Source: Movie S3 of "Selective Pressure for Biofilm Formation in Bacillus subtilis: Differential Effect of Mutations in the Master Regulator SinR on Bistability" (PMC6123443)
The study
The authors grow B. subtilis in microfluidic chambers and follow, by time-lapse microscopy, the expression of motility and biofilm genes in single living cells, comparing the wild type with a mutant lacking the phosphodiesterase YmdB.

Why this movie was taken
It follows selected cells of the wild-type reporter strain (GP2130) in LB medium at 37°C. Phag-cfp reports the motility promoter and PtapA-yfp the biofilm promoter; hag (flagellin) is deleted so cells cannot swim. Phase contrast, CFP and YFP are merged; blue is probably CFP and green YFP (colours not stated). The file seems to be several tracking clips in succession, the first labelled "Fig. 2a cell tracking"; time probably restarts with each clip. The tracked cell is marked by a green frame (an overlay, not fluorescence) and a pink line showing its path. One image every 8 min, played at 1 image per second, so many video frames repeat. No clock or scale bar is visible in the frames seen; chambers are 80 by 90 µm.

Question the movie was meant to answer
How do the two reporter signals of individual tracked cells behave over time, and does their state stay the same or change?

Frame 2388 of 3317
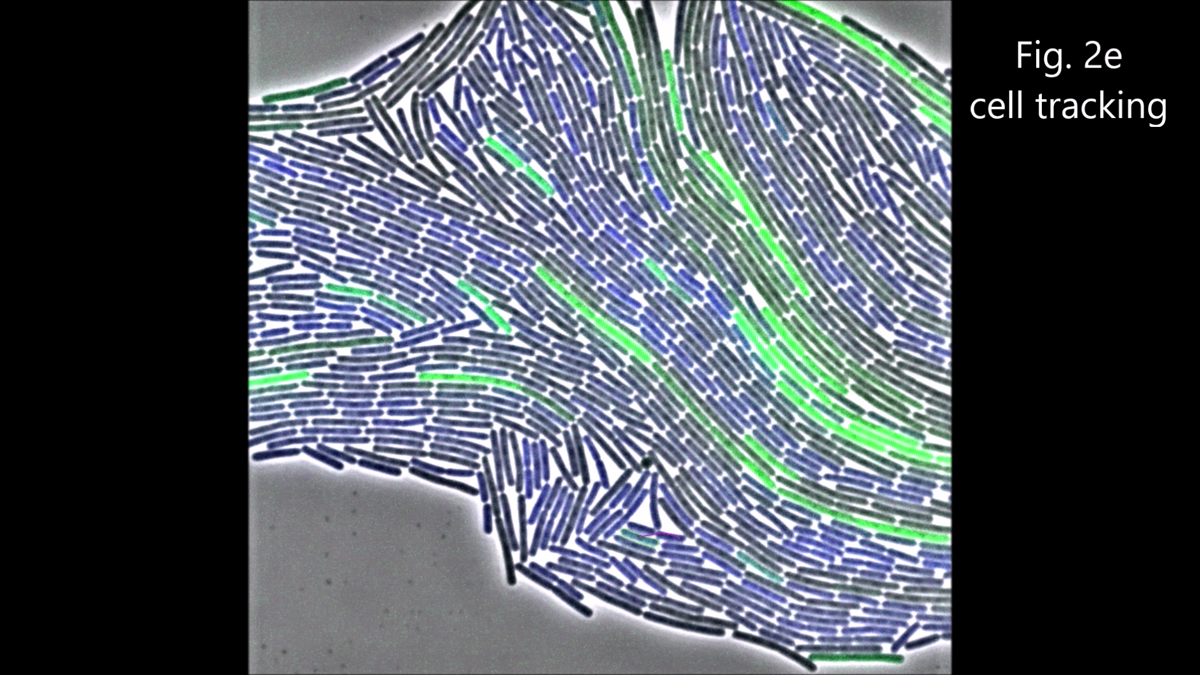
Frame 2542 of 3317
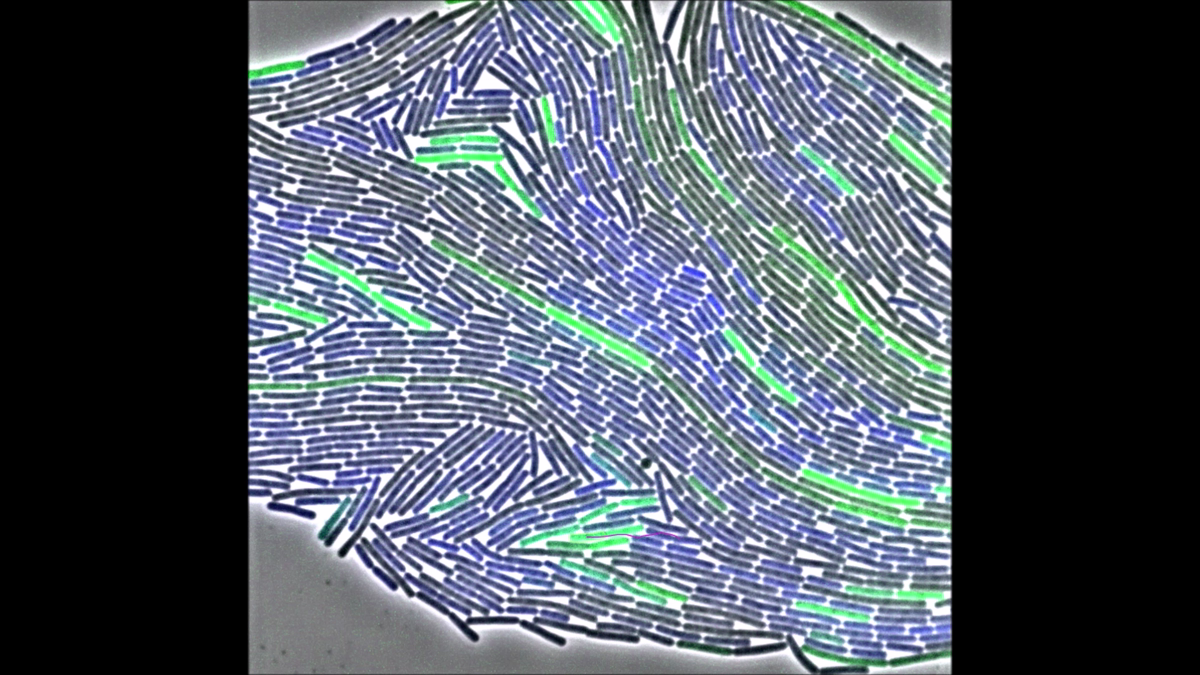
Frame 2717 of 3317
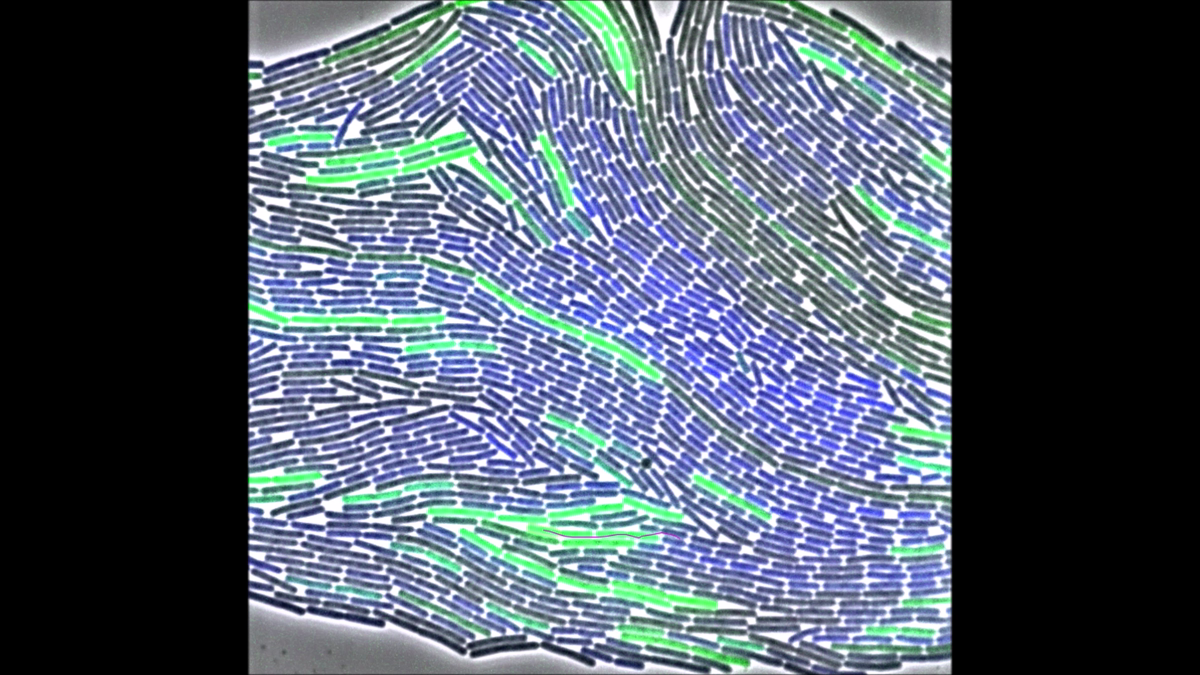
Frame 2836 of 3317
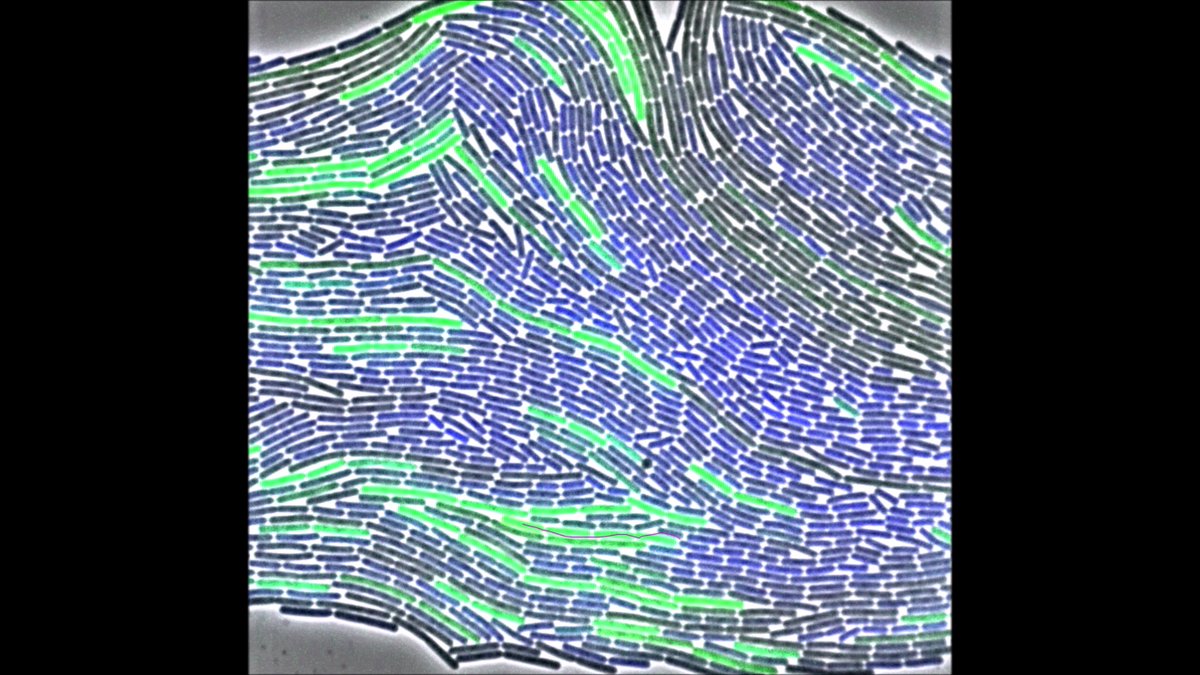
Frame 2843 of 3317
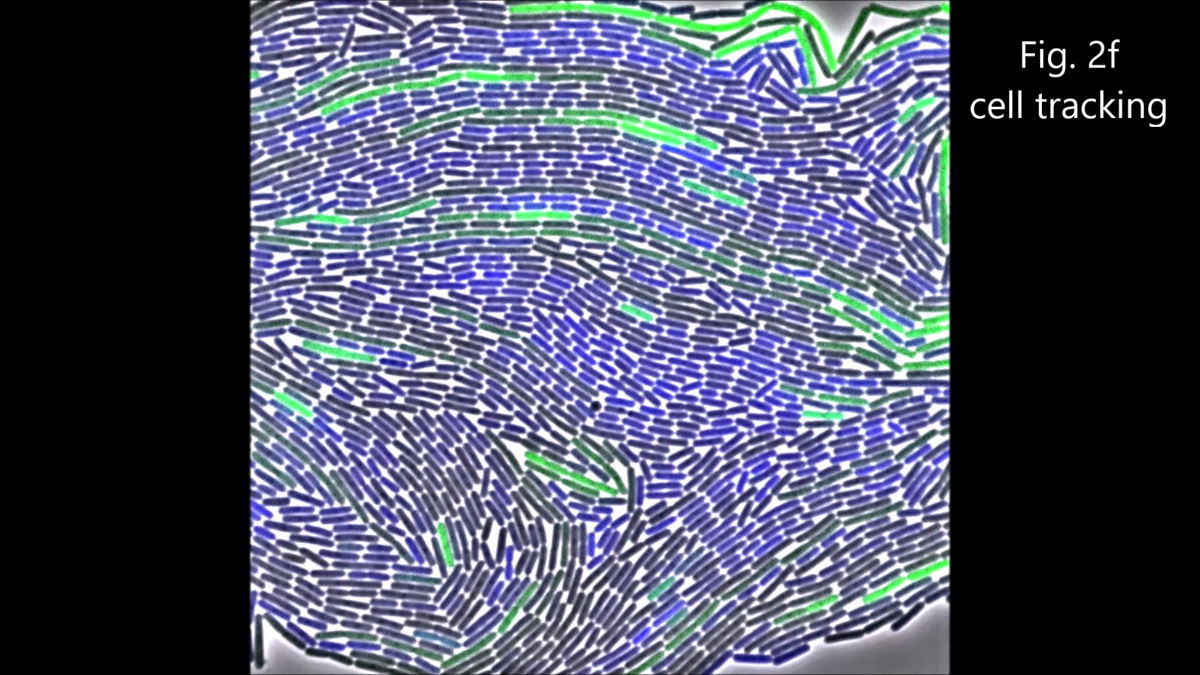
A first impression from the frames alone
A Phag-bright domain expands faster than division alone would easily explain. A compact cluster of Phag-bright rods becomes a broad central patch in about 50 min (30 video frames are 8 min). At the roughly 30-min doubling measured early in the other chamber, one cell's progeny would grow only about threefold, but by eye the bright area grows well beyond that. Inference: neighbours were recruited through a shared local condition (crowding, nutrient or oxygen depletion, a diffusing signal), or related cells crossed threshold together after a common ancestral change. A broad Phag patch also forms centrally in the other chamber (883-981, 2843-3305), which favours position. This contrasts with PtapA onset, which appears cell by cell: the two programmes may be triggered differently, one regionally and one by chance.

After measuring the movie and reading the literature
A motility-gene patch widens by gradual shared brightening
In one crowded single-layer bacterial colony, the area of cells with a strong motility-gene signal tripled in 48 minutes, largely because a band of already slightly brighter cells brightened together rather than because the first bright cells multiplied; whether shared surroundings or shared ancestry caused this is untested.

Two tests that the claim needs could not be made: pedigrees and raw CFP. Growth was subtracted in one of three chambers only.

In the 2e chamber the widening is real. Area above a fixed signal level grew 3.1-fold in 48 minutes, with stable display scale and almost no saturation. Tissue expanded about 1.35-fold meanwhile. Growth rate is the weak point: over the preceding 88 minutes the patch's own material grew 2.3-fold, faster than the flow average. At a 30-minute doubling, growth would nearly suffice at this threshold; measured growth was far slower.

Most of the final bright area at the middle threshold, 53%, lay beyond a one-cell margin around initially bright cells; at the loose threshold only 33%, at the strict one 63%. Of six large spots inspected, four rose smoothly and two were tracking errors; inside the patch's bounding box it was two and two. Recruitment is therefore supported in direction but overestimated in amount.

"Recruitment" also overstates the change. Followed backward, the patch was a contiguous band of average brightness at the clip's start, already brighter than the colony 48 minutes before the window opened, and just under my threshold when it did. The visible spread is largely this band crossing a visible level together. There is no sign of a switch or moving front.

Position and kinship both leave marks. The rise is larger near the field centre and shared across adjacent files, but position explains a minority of variance, and correlation along files is stronger. A common older ancestor remains possible. Slow growth as local cause is not supported: bright areas sometimes grew slightly faster. Haze from bright neighbours is minor beyond a few cell widths. Nutrient, oxygen, crowding and signalling are untested, as is the contrast with matrix-gene onset.

Bright area also widened quickly in the other wild-type chamber and in the ymdB mutant, with slower intervals in both; the mutant's bright region did not stay central.

Figures 1-3 already show the rising hag share and gradual single-cell onset; I found no spatial analysis in the parts read. The nearest opened work reports regulated hag in submerged biofilms. What remains new is small: one chamber in which widening exceeds division.

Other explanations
1. Progeny of the initial bright cluster only: against, expansion about 1.35x v 3.1x, 53% of final >75 area beyond the seed margin; weakened by registration jumps and by only 33% beyond margin at >60. About 3% as sole cause.
2. Related cells rising together after an older common ancestral change: for, the patch traces to one contiguous band, elevated together from 2371, with strong along-file correlation; against, band average at 2221 and across-file sharing. Not excluded without pedigrees. About 28% as sole cause.
3. Display artefact: rescaling and saturation rejected. Threshold crossing is part of the answer: the band was already at median 67 when the window opened. No advancing front is shown.
4. Optical haze: 5th percentile of cores 45-75 px away stays 11-15 and in or within 15 px of the patch 39-46 while smoothed patch area grows 34-fold from 2491. Haze within one or two cell widths is not excluded. About 4%.
5. Passive accumulation by slower growth: local growth hardly predicts rise (r=0.08) and bright areas often grew as fast or faster. About 5% as sole cause; may contribute to the colony-wide rise.
6. Diffusing signal between cells: not tested.
7. tapA onset is cell by cell, by contrast: not tested here.

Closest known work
Nearest opened: PMC10661151 (passages): in submerged B. subtilis biofilm hag is upregulated as tapA-tasA begins to fall and narG-I gradually rises, hag oscillates, and minor motile cells lie beneath matrix cells. Same: time- and place-dependent hag in dense communities. Left as new: in a monolayer, accounting that separates widening of a hag-bright patch from division, in one chamber.
PMC6123443 (source, opened): same data; population rise and gradual single-cell onset, no spatial account found.
PMC10686836 (passages): motility genes vary in space and time in swarms, at larger scale.
PMC5481542 (passages): models nutrient gradients in picolitre chambers; mechanism possible here but rich medium may abolish it.
PMC6282208 (passages): commentary on the source, no spatial hag result in the passages read.
PMC7031267, PMC9931155, PMC13277317: abstracts only.

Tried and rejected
Coarse flow (about 20-40% outlier vectors) replaced by refined flow; per-step CFP correlation then 0.90-0.95. Automatic cell counts in backtracked bands failed (0-12 components), so my 30-40 founder estimate is by area only and uncertain. Pedigrees not attempted (8-min merged frames; 2 of 6 checked spots jumped; apparent seed loss 36%). Rescaling and saturation rejected. Central position rejected as a general rule. An error in my first draft is corrected: 2221 is 136 min before 2731, not before 2551.

